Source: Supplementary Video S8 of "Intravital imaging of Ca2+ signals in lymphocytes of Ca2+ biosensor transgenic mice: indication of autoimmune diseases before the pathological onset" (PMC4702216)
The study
The authors made transgenic mice that carry the FRET-based calcium indicator yellow cameleon 3.60 (YC3.60), switched on by Cre in chosen cell types, and used them to image calcium signals in lymphocytes inside living, anaesthetised mice.

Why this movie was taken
It applies the method to a mouse lacking CD22, an inhibitory coreceptor of the B-cell antigen receptor; the authors use this line as an autoimmune-prone model. The genotype is YC3.60flox/CD19-Cre/CD22-/-, so the indicator is expressed in B cells. The surgically exteriorised spleen was filmed by confocal microscopy with 458 nm excitation. It is a single panel showing the YFP/CFP ratio in rainbow pseudocolour, which reports relative calcium concentration; redder colours should mean a higher ratio, but no colour key is shown in the frames. The source does not say what the large blue textured patches are. White arrows mark cells the authors selected. There are 61 frames, 5 s apart, and the printed clock runs from 00 to 05:00 (5 min). Scale bar 25 µm.

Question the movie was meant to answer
What do calcium levels in individual splenic B cells do over time in a mouse lacking CD22?

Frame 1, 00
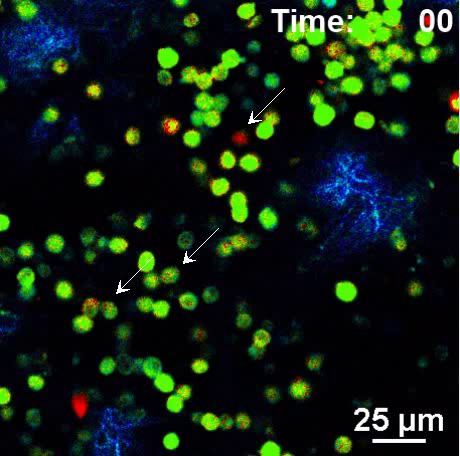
These are B cells in the spleen of a living mouse, round lymphocytes roughly 7–9 µm across, scattered singly and in clusters. Each carries YC3.60, in which calcium-bound calmodulin folds onto its partner peptide and brings CFP and YFP together, so the YFP/CFP ratio rises with cytosolic calcium.

In B cells generally, antigen-receptor engagement activates Syk and PLCγ2. The resulting IP3 empties ER stores, and store-operated channels then admit calcium. CD22 normally restrains this in two ways: its ITIMs recruit the phosphatase SHP-1, and a separate tail motif couples it through Grb2 to the calcium pump PMCA, speeding extrusion [PMC5302901]. With CD22 missing, the movie asks whether individual cells show calcium rises, how large they are and how long they last, with no added stimulus mentioned.

At this moment most B cells sit at an intermediate ratio, probably near rest, though the brightest ones may be saturated and unable to report a rise. A few stand out with a much higher ratio, including the cell near the uppermost arrow and an elongated one at the lower left. The cells near the other two arrows are only patchily raised. One frame cannot separate a transient from sustained elevation, or from a dying or autofluorescent cell.

The fibrous, low-ratio patches between the cells lack lymphocyte shape; they may be autofluorescent stroma or matrix, but their identity is unknown.

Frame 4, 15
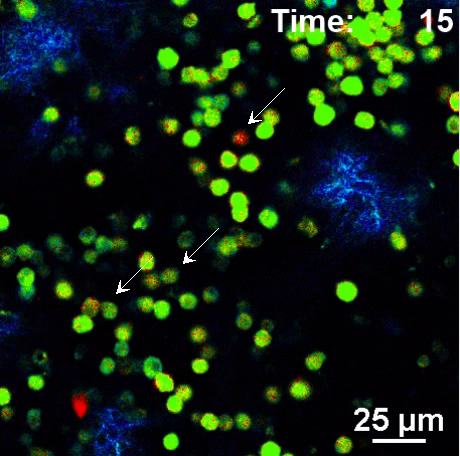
The B cell at the uppermost arrow holds a high ratio in every sample across these 15 s, so its signal is not a single brief spike. If it is calcium, entry must be keeping pace with extrusion, probably through store-operated channels. Loss of CD22 could favour this, but there is no CD22-sufficient cell here to compare.

A B cell to its left goes the other way, its high-ratio areas shrinking stepwise toward the intermediate level of its neighbours. PMCA and SERCA pumps clearing a transient could do this within seconds, although a small focus shift could contribute. The cells at the other two arrows show no lasting rise. The pair by the middle arrow fades and returns together, which fits tissue movement better than signalling.

The elongated object at the lower left keeps the same ratio, shape and place, making a dying or autofluorescent cell more plausible than an actively signalling one, though sustained high calcium remains possible.

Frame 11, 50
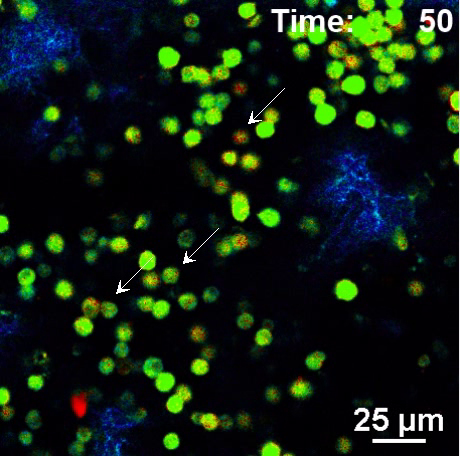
Calcium in these B cells varies cell by cell, with no wave passing between neighbours. The cell at the uppermost arrow drops out of the focal plane at 20 s and returns at 25 s. By 30–35 s it is well in focus yet reads mostly intermediate, so its calcium has really fallen from the high level held through 15 s; from 40 s it is patchily raised again. Store-operated entry and pump clearance are probably shifting in balance. A dim cell just above it reads largely high from 30 s through 50 s, apparently a longer rise of its own.

In the upper cluster, one B cell reads high almost throughout at 25 s and is mixed five seconds either side, while the cells around it stay steady. Although the tissue shifts slightly at that moment, this fits a brief store release cleared within 10 s.

In the lower arrowed pair, the left cell stays patchily raised and the right one never rises beyond its flicker. Several B cells dim or brighten together, so tissue motion is still changing which cells are sampled. The unchanged lower-left body still does not behave like a signalling cell.

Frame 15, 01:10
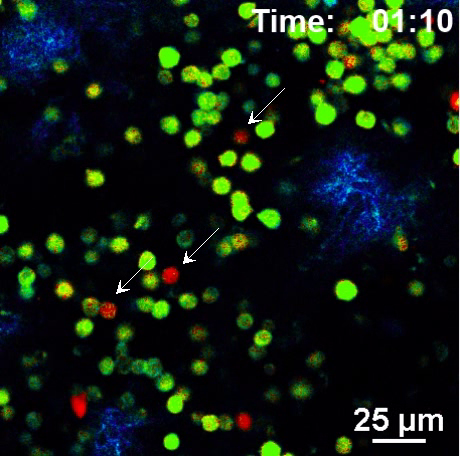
Several B cells abruptly raise their calcium. The right-hand cell of both the middle and lower arrowed pairs stays near its earlier mixed ratio through 01:05, then reads high almost throughout at 01:10, far beyond the earlier flicker. Their touching partners barely change and both cells keep their position, which argues against focus shift and against calcium spreading by contact.

A rise within one 5 s step fits IP3-driven store release, probably joined by store-operated entry. Loss of CD22–SHP-1 braking could lower the threshold, but the trigger is not visible. One sample cannot yet show duration.

An unmarked B cell at the end of the short row near the bottom is high over about two thirds of its area at 00:55, mixed at 01:00 and fully high at 01:10, so it fires twice in 15 s. A cell in the upper cluster is also partly raised at 01:10. Such synchrony in separated cells could be chance or a shared stimulus. A cell cut off by the right edge turns high too, but as it slips from view, so tissue motion explains it better.

The uppermost arrowed cell climbs from mixed at 50 s to high almost throughout by 01:00 and is still high at 01:10, a renewed rise over about 10 s; at 01:05 it mainly dims.

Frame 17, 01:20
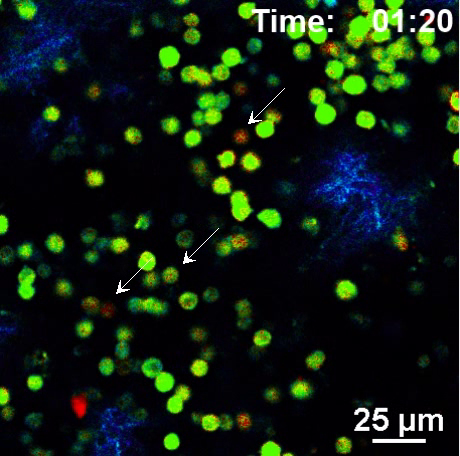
The B cells that rose at 01:10 bring their calcium back down, each on its own schedule, so these are brief transients. The middle arrowed cell stays high at 01:15 and returns to a mixed ratio by 01:20, giving an elevated phase of under 15 s. The lower arrowed cell and the one near the bottom have already fallen by 01:15, so theirs last under 10 s. Both rise again at 01:20: the lower cell reads high over nearly all its area although the pair has dimmed and its partner stays mixed, and the bottom cell is high over about two thirds of its area. PMCA and SERCA probably clear the calcium once release or entry subsides. CD22 normally also boosts PMCA [PMC5302901], so these cells evidently shut off without that help.

The staggered decay argues against one tissue-wide artefact, though the rises may still share a trigger. Another cell, below the uppermost arrow, flares at 01:15 and recovers by 01:20. Its high rim could be entry at the membrane, but saturation could make its bright centre read falsely low. The uppermost arrowed cell remains raised, though more mixed at 01:20.

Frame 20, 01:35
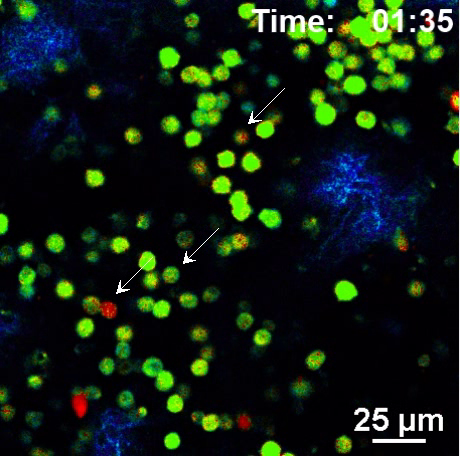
The B cell on the right of the lower arrowed pair now holds its calcium high in a second, longer rise. Already raised at 01:20, it reads high almost throughout at 01:25, 01:30 and 01:35, so this elevation has lasted about 15 s so far, against under 10 s for the first. Its touching partner stays mixed, so the control is still cell-autonomous.

A brief first pulse followed by a plateau could mean that store release has now recruited sustained store-operated entry. Missing SHP-1 braking might favour that, though this remains a guess.

The middle arrowed cell settles to an intermediate ratio, consistent with completed clearance, and the uppermost one becomes more mixed. The cell near the bottom behaves differently from the plateau: high at 01:25, mixed at 01:30 and high again at 01:35 while its row-mates stay steady. That makes at least four rises in 40 s, a burst of separate pulses rather than one held elevation, as repeated store release with fast clearance would give.

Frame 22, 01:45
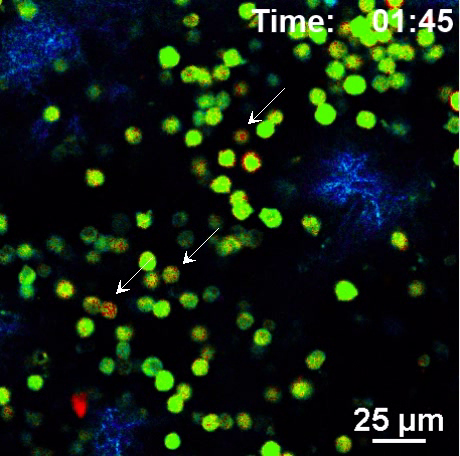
The B cell on the right of the lower arrowed pair eases its second calcium rise without ending it. Its YC3.60 ratio is still high at 01:40, while the pair dims with tissue motion, and about two thirds of the cell still reads high at 01:45, far above its level before 01:10. After roughly 20 s near its peak, entry may be tapering while PMCA and SERCA catch up, but the pumps have not yet restored baseline. The cell near the bottom, in contrast, is fully mixed again by 01:40, so its 01:35 rise was another pulse of under 10 s.

The B cell below the uppermost arrow that flared at 01:15 again shows a high rim at 01:45, while its neighbour changes little and its own bright centre is no larger or smaller than before. Repeated rises about 30 s apart would fit an oscillating store release and refilling cycle, but two events do not establish a rhythm, and detector saturation may still hide the true ratio in its centre.

The middle arrowed cell becomes slightly more mixed at 01:45, which is too small to call a new transient.

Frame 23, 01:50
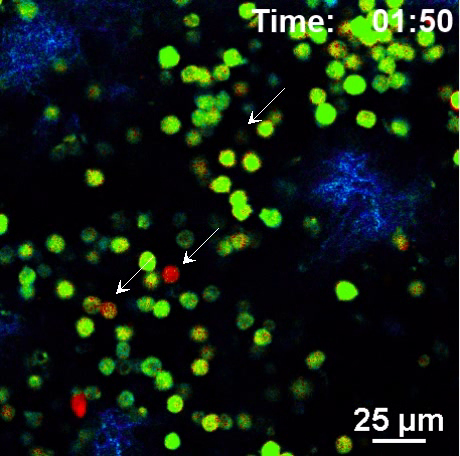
The B cell at the middle arrow fires a second calcium transient, going from a mixed ratio at 01:45 to high across almost its whole area at 01:50. This comes about 40 s after its first rise at 01:10, and the ratio had recovered in between, so the cell could be re-excited. Rapid IP3-driven store release would fit the onset, with the gap giving SERCA time to refill the ER. Two events still cannot distinguish a regular oscillation from repeated independent triggers.

Its touching neighbour stays mixed, and the firing cell keeps its size and place, so focus drift is an unlikely cause even though other cells dim. The right cell of the lower pair remains partly raised and does not fire with it. Having risen together at 01:10, the two are now out of step, which weakens the idea of a shared trigger.

The B cell below the uppermost arrow loses most of its high rim, consistent with another brief rise ending. The uppermost arrowed cell has nearly left the focal plane, so its calcium cannot be judged.

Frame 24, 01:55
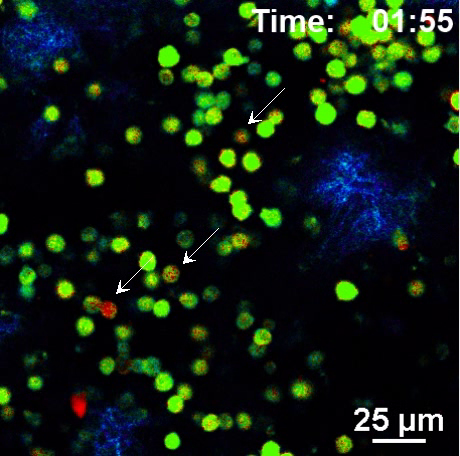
The B cell at the middle arrow has already cleared most of its second calcium rise. Its ratio was high almost throughout at 01:50 and is mixed again at 01:55, with the cell still in place and similarly sized. The high phase therefore lasted under 10 s, a little shorter than the first. So short a pulse suggests store release with little sustained entry, and calcium extrusion and SERCA uptake still work quickly in this CD22-deficient cell.

The right-hand cell of the lower pair does the opposite, climbing from partly raised to mostly high, while its touching partner stays mixed. It had not returned to baseline since 01:20, so this is a second peak riding on one elevation that has now lasted about 35 s. That fits ongoing store-operated entry with renewed IP3-driven release on top of it; one sample cannot show how long this peak will last.

The uppermost arrowed cell re-enters the focal plane, dim and mixed with some high areas, so its absence at 01:50 was tissue movement.

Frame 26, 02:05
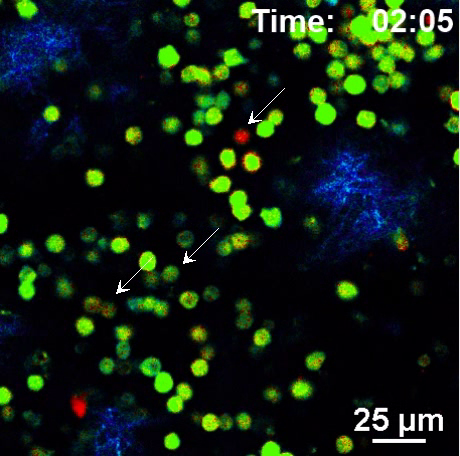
The B cell at the uppermost arrow is in a renewed calcium rise: dim and mixed at 01:55, it is high by 02:00 and still higher at 02:05. This climb over about 10 s is slower than the one-step rises elsewhere and could reflect store-operated entry gradually outpacing extrusion. The cell is also coming back into focus, so the true onset is uncertain. The B cell below it again shows a fainter high rim at 02:05, about 20 s after the last, favouring repeated but irregular activity.

The right-hand cell of the lower pair brings its elevation down at last, still raised at 02:00 but largely mixed by 02:05, about 40 s after it began at 01:20; both partners dim, so the exact end is blurred. The middle arrowed cell settles to an intermediate ratio, showing its second transient fully cleared.

The repeatedly firing B cell near the bottom is fully high at 02:00 and mixed five seconds either side, while its neighbours barely change. After pausing since 01:35 it gives another short pulse, fitting brief store release with rapid clearance. A brighter cell at the lower right is also partly raised only at 02:00.

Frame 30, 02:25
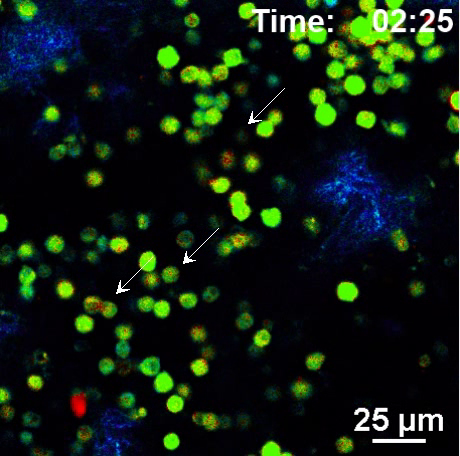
The B cell on the right of the lower arrowed pair stays restless after its long rise. From largely mixed at 02:05 it is high over about half its area at 02:10, dips at 02:15, reaches about three quarters at 02:20 and is back near its resting mix by 02:25. The dip is real enough to be two small pulses, but 5 s sampling cannot exclude one uneven rise of 10–15 s. Partial rises of variable duration fit recurrent IP3-driven release with changing amounts of entry; loss of SHP-1 braking could help keep it going.

The middle arrowed cell stays intermediate, so activity is not uniform even among responsive cells. The uppermost arrowed cell is still high at 02:10, then becomes mixed at 02:15 and more so at 02:20 while still visible, so its calcium is falling before it leaves focus at 02:25.

In the upper cluster, the B cell that pulsed at 25 s reads high only at 02:20, with neighbours steady: another brief, cell-autonomous transient in the same cell. Cells newly visible at left by 02:25 show that the focal plane has shifted.

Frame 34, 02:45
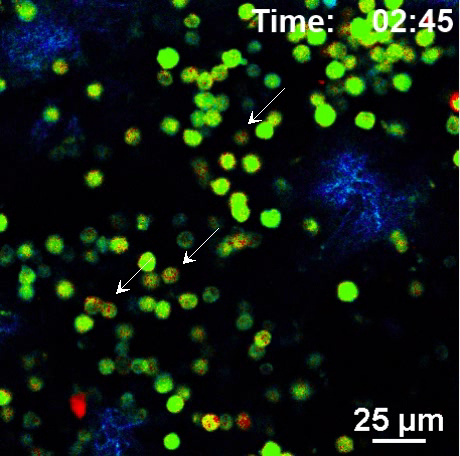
The B cell at the middle arrow fires a third calcium transient, high almost throughout at 02:40 and falling back to a mixed ratio by 02:45. Its rises now come about 40 and 50 s apart, each brief and cleared in between. That fits repeated IP3-driven store release with SERCA refilling, though three events do not prove an oscillator.

The right-hand cell of the lower pair rises yet again, high at 02:35 and 02:40, then lower but still patchily raised at 02:45. It starts before the middle cell and fires more often, so their overlap need not mean a shared trigger. The repeatedly firing cell near the bottom switches to high at 02:45, its first full rise since 02:00, and its larger row-mate is partly raised too. At the lower right, the B cell that rose at 02:00 is partly high once more at 02:40 only, so repetition is not confined to the arrowed cells.

The uppermost arrowed cell returns dim and mixed, so its 02:05 rise has ended. Of the two cells below it, the left one reads high while dim at 02:25 and loses this as it brightens, a reading set by focus and saturation; the right one, which showed the earlier rim flares, has none here.

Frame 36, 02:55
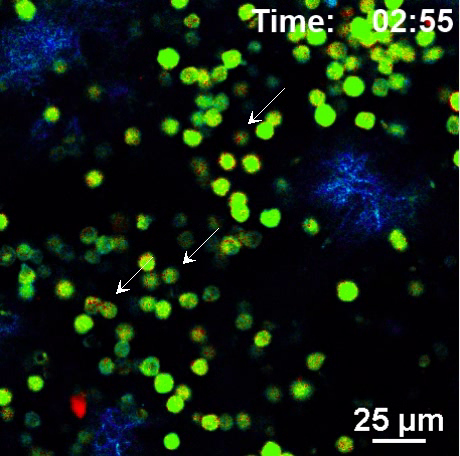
The active B cells are mostly bringing their calcium back down, with no new rise in the three arrowed groups. Near the bottom, the cell that read high only at 02:45 is intermediate by 02:50 and stays there, so its high phase lasted under 10 s. A cell close to it, also raised at 02:45, falls over the same step while the dimmer cell between them barely changes. Two rises that coincide without involving that neighbour argue against spread by contact; chance or a common trigger both remain possible. Such short pulses fit store release cleared by SERCA and PMCA, with little sustained entry.

The middle arrowed cell is intermediate at 02:55, so its third transient has cleared, although tissue motion nearly hid the pair at 02:50. The right cell of the lower pair declines more gradually, ending its fifth rise, while its partner keeps patchily raised areas. The uppermost cell stays dim and mixed.

Even without CD22, these cells return toward baseline between transients.

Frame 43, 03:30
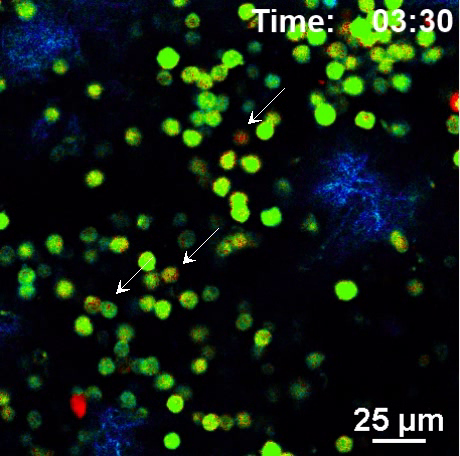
The B cell at the middle arrow fires a fourth calcium transient. It is mixed through 03:15, high throughout at 03:20 and 03:25, and only patchily raised by 03:30, so the high phase lasted under 15 s, much like its first. Its rises now come 40–50 s apart. That near-regular spacing favours a store release and refilling cycle over wholly independent triggers, and the touching neighbour stays mixed throughout.

The right cell of the lower pair, previously one of the most active, shows no rise and ends at a low ratio, so its repetitive firing has paused. Weakening receptor drive or slow store recovery could explain this. Loss of CD22 evidently does not commit a cell to constant signalling.

Two unmarked cells keep repeating: the one near the bottom is fully high at 03:05, and the one in the upper cluster only at 03:25, about a minute after its 02:20 pulse, both with quiet neighbours. The uppermost arrowed cell is largely high at 03:20, drops out of focus at 03:25 and is high again at 03:30, so a new rise is probably under way.

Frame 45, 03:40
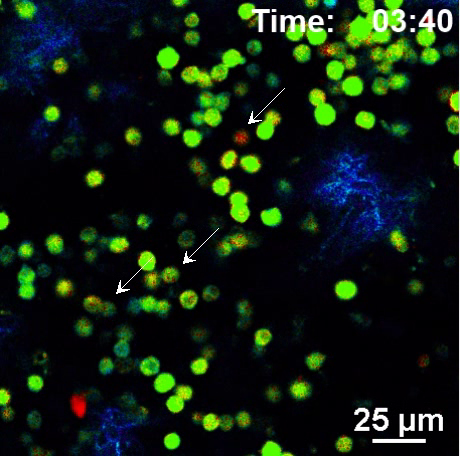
The uppermost arrowed B cell sustains its calcium rise. Its YC3.60 ratio stays high from 03:30 through 03:35 and is, if anything, higher at 03:40, with the cell in the same place; apart from the out-of-focus sample at 03:25 it has been raised since 03:20. An elevation of about 20 s suggests continued store-operated entry, unlike the short pulses elsewhere, and weaker SHP-1 braking could help prolong it.

The middle arrowed cell finishes its fourth transient. A few high patches remain at 03:30, and by 03:35 it already matches its touching neighbour. This residue clears over one more step, as after its second and third rises, so PMCA and SERCA are working at much the same pace each time.

In the lower pair, a high-ratio patch appears at the contact between the cells only at 03:35. Localised entry is possible, but both cells dim by 03:40 as tissue motion changes the focal plane, so it is not convincing evidence that the right cell has resumed firing.

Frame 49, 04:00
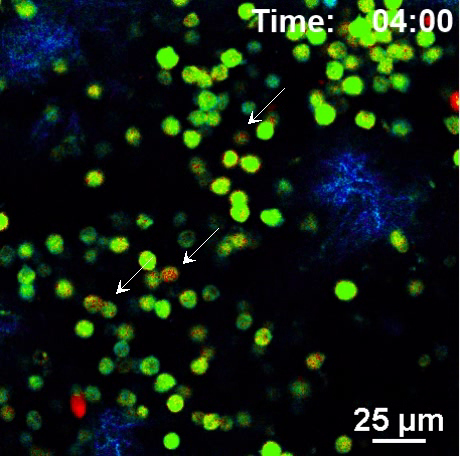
The B cell at the middle arrow starts a fifth calcium transient, staying mixed through 03:55 and reading high over about three quarters of its area at 04:00, while its touching neighbour stays mixed. Its rises have begun 40–50 s apart, which further supports a store release and refilling cycle under continuing, unseen IP3 drive. Loss of SHP-1 braking could help sustain that drive, but this cell cannot show it without a CD22-sufficient control.

The right cell of the lower pair comes back into clear view from 03:45 and remains low, so its pause is real rather than a focus effect. Its partner stays patchily raised, suggesting a modestly elevated level without distinct pulses.

The uppermost arrowed cell is still raised at 03:45 but mostly mixed by 03:50 while equally visible, so its rise of about 25 s has ended. Near the bottom, the repeatedly firing cell gives a partial pulse at 03:50. In the upper cluster, one B cell reads high only at 03:45, fitting brief release and rapid clearance. A cell at the right edge turns high at 04:00 as it slips out of the field, so this is more likely tissue motion than signalling.

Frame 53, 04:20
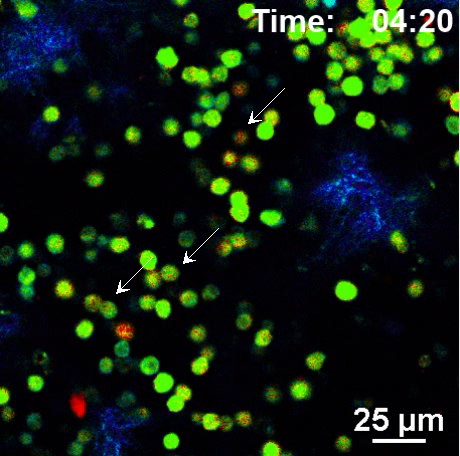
The B cell at the middle arrow completes its fifth calcium transient, and a previously quiet B cell begins one. In the middle cell the YC3.60 ratio climbs further from 04:00 to a peak at 04:05, then is back to mixed by 04:10. The rise spans at least two samples and the fall only one, so SERCA and PMCA probably clear the calcium with little lingering entry.

Just below the lower pair, a B cell that was mixed through 04:15 reads high almost throughout at 04:20 without moving, while the cell touching it stays low. This again looks like cell-autonomous store release; its duration is unknown.

In the lower pair, the right cell stays low and its partner patchily raised. The uppermost arrowed cell goes from patchy at 04:00 to high almost throughout at 04:05 and 04:10, and eases by 04:20. It is fairly dim but changes little in brightness over these samples, so this is probably a further rise, about 25 s after its last one ended. A cell beside the arrow is partly high at 04:15 only.

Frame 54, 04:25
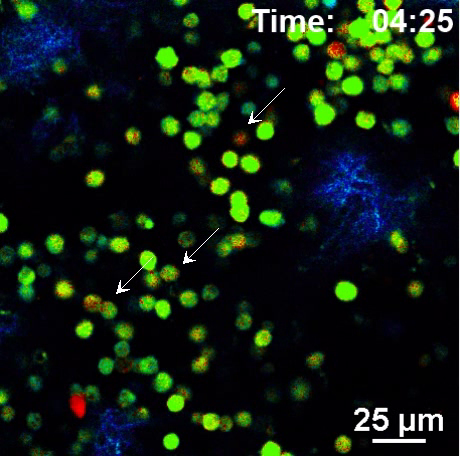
The B cell just below the lower arrowed pair has already cleared its calcium rise. It was high almost throughout at 04:20 and back to its neighbours' mixed ratio at 04:25, still in place, so the high phase lasted under 10 s. That fits a single IP3-driven store release, with SERCA and PMCA restoring baseline before much store-operated entry developed.

As it recovers, the B cell in the upper cluster that pulsed at 25 s, 02:20 and 03:25 switches to high again while the cells around it change little. The last three pulses are about a minute apart, slower than the middle arrowed cell, so each responsive cell keeps its own pace. The distance between firing cells and the quiet ones beside them again favours independent firing over a spreading signal. A cell cut off by the right edge also turns high, but it does so whenever tissue motion pushes it out of the field.

The middle arrowed cell stays mixed after its fifth transient. In the lower pair, the left cell becomes high over nearly half its area, a little beyond its usual flicker, while the right stays low. The uppermost cell remains dim and raised. Below it, a cell loses its high rim as it brightens with a focus shift, supporting saturation or sampling rather than calcium clearance.

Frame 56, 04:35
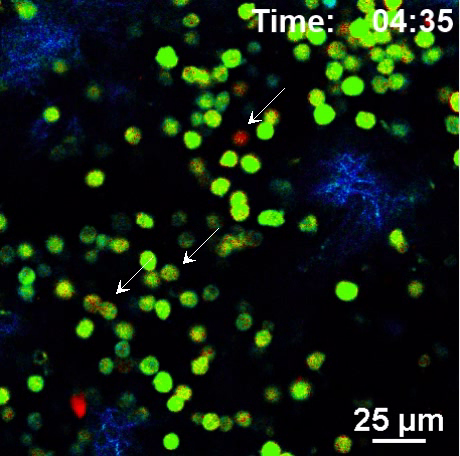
The uppermost arrowed B cell holds its calcium up, while the brief pulse in the upper cluster ends. The arrowed cell, dim but already largely high at 04:25, reads high almost throughout at 04:30 and 04:35 in the same place. It has brightened as it comes into focus, so how much of the increase is new calcium is uncertain, but it has been raised with only a partial dip since 04:05. Store-operated entry probably keeps it there. The cluster cell is back to a mixed ratio by 04:30, so its high phase lasted under 10 s, as expected when SERCA and PMCA clear a single store release.

The cell at the right edge shows only a high rim again as it moves back into view and its centre brightens, so saturation could be hiding its true ratio.

The middle arrowed cell nearly disappears with tissue motion at 04:30 and returns mixed, with no sixth transient seen 35 s after the fifth began; that is still short of its usual 40–50 s spacing. The lower pair changes no more than its usual flicker.

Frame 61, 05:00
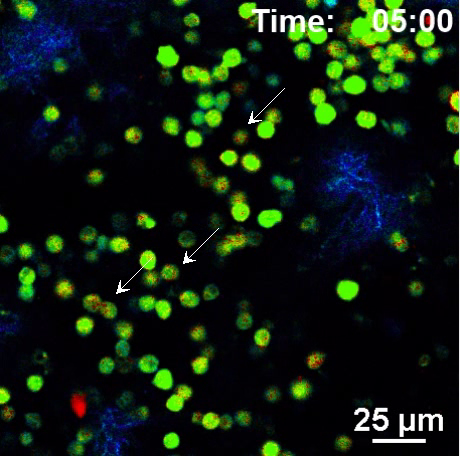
Individual B cells keep firing separately to the end of the movie, while the middle arrowed cell falls silent. That cell stays mixed to 05:00, 60 s after its fifth rise began and beyond its earlier 40–50 s spacing. A short pulse could have been missed at 04:30, but the gap weakens the case for a regular store release and refilling cycle and suggests fading IP3 drive.

Two unmarked cells continue their repeats: the one in the upper cluster is about half high at 04:50, and the one near the bottom is fully high at 04:55, among at least nine rises it has made since 00:55. To the left of the middle arrow, a bright B cell is partly high only at 04:40. Each returns to mixed by the next sample, fitting fast SERCA and PMCA clearance. A B cell at the lower right instead climbs from 04:45 to 04:55 and remains patchily raised, perhaps with more store-operated entry.

The uppermost arrowed cell is high again at 04:45 and 04:50, then declines to mixed by 05:00, though focus blurs its course at 04:40. The lower pair only flickers.

Overall, calcium in these CD22-deficient B cells is intermittent and heterogeneous; whether CD22 loss causes this needs CD22-sufficient cells.

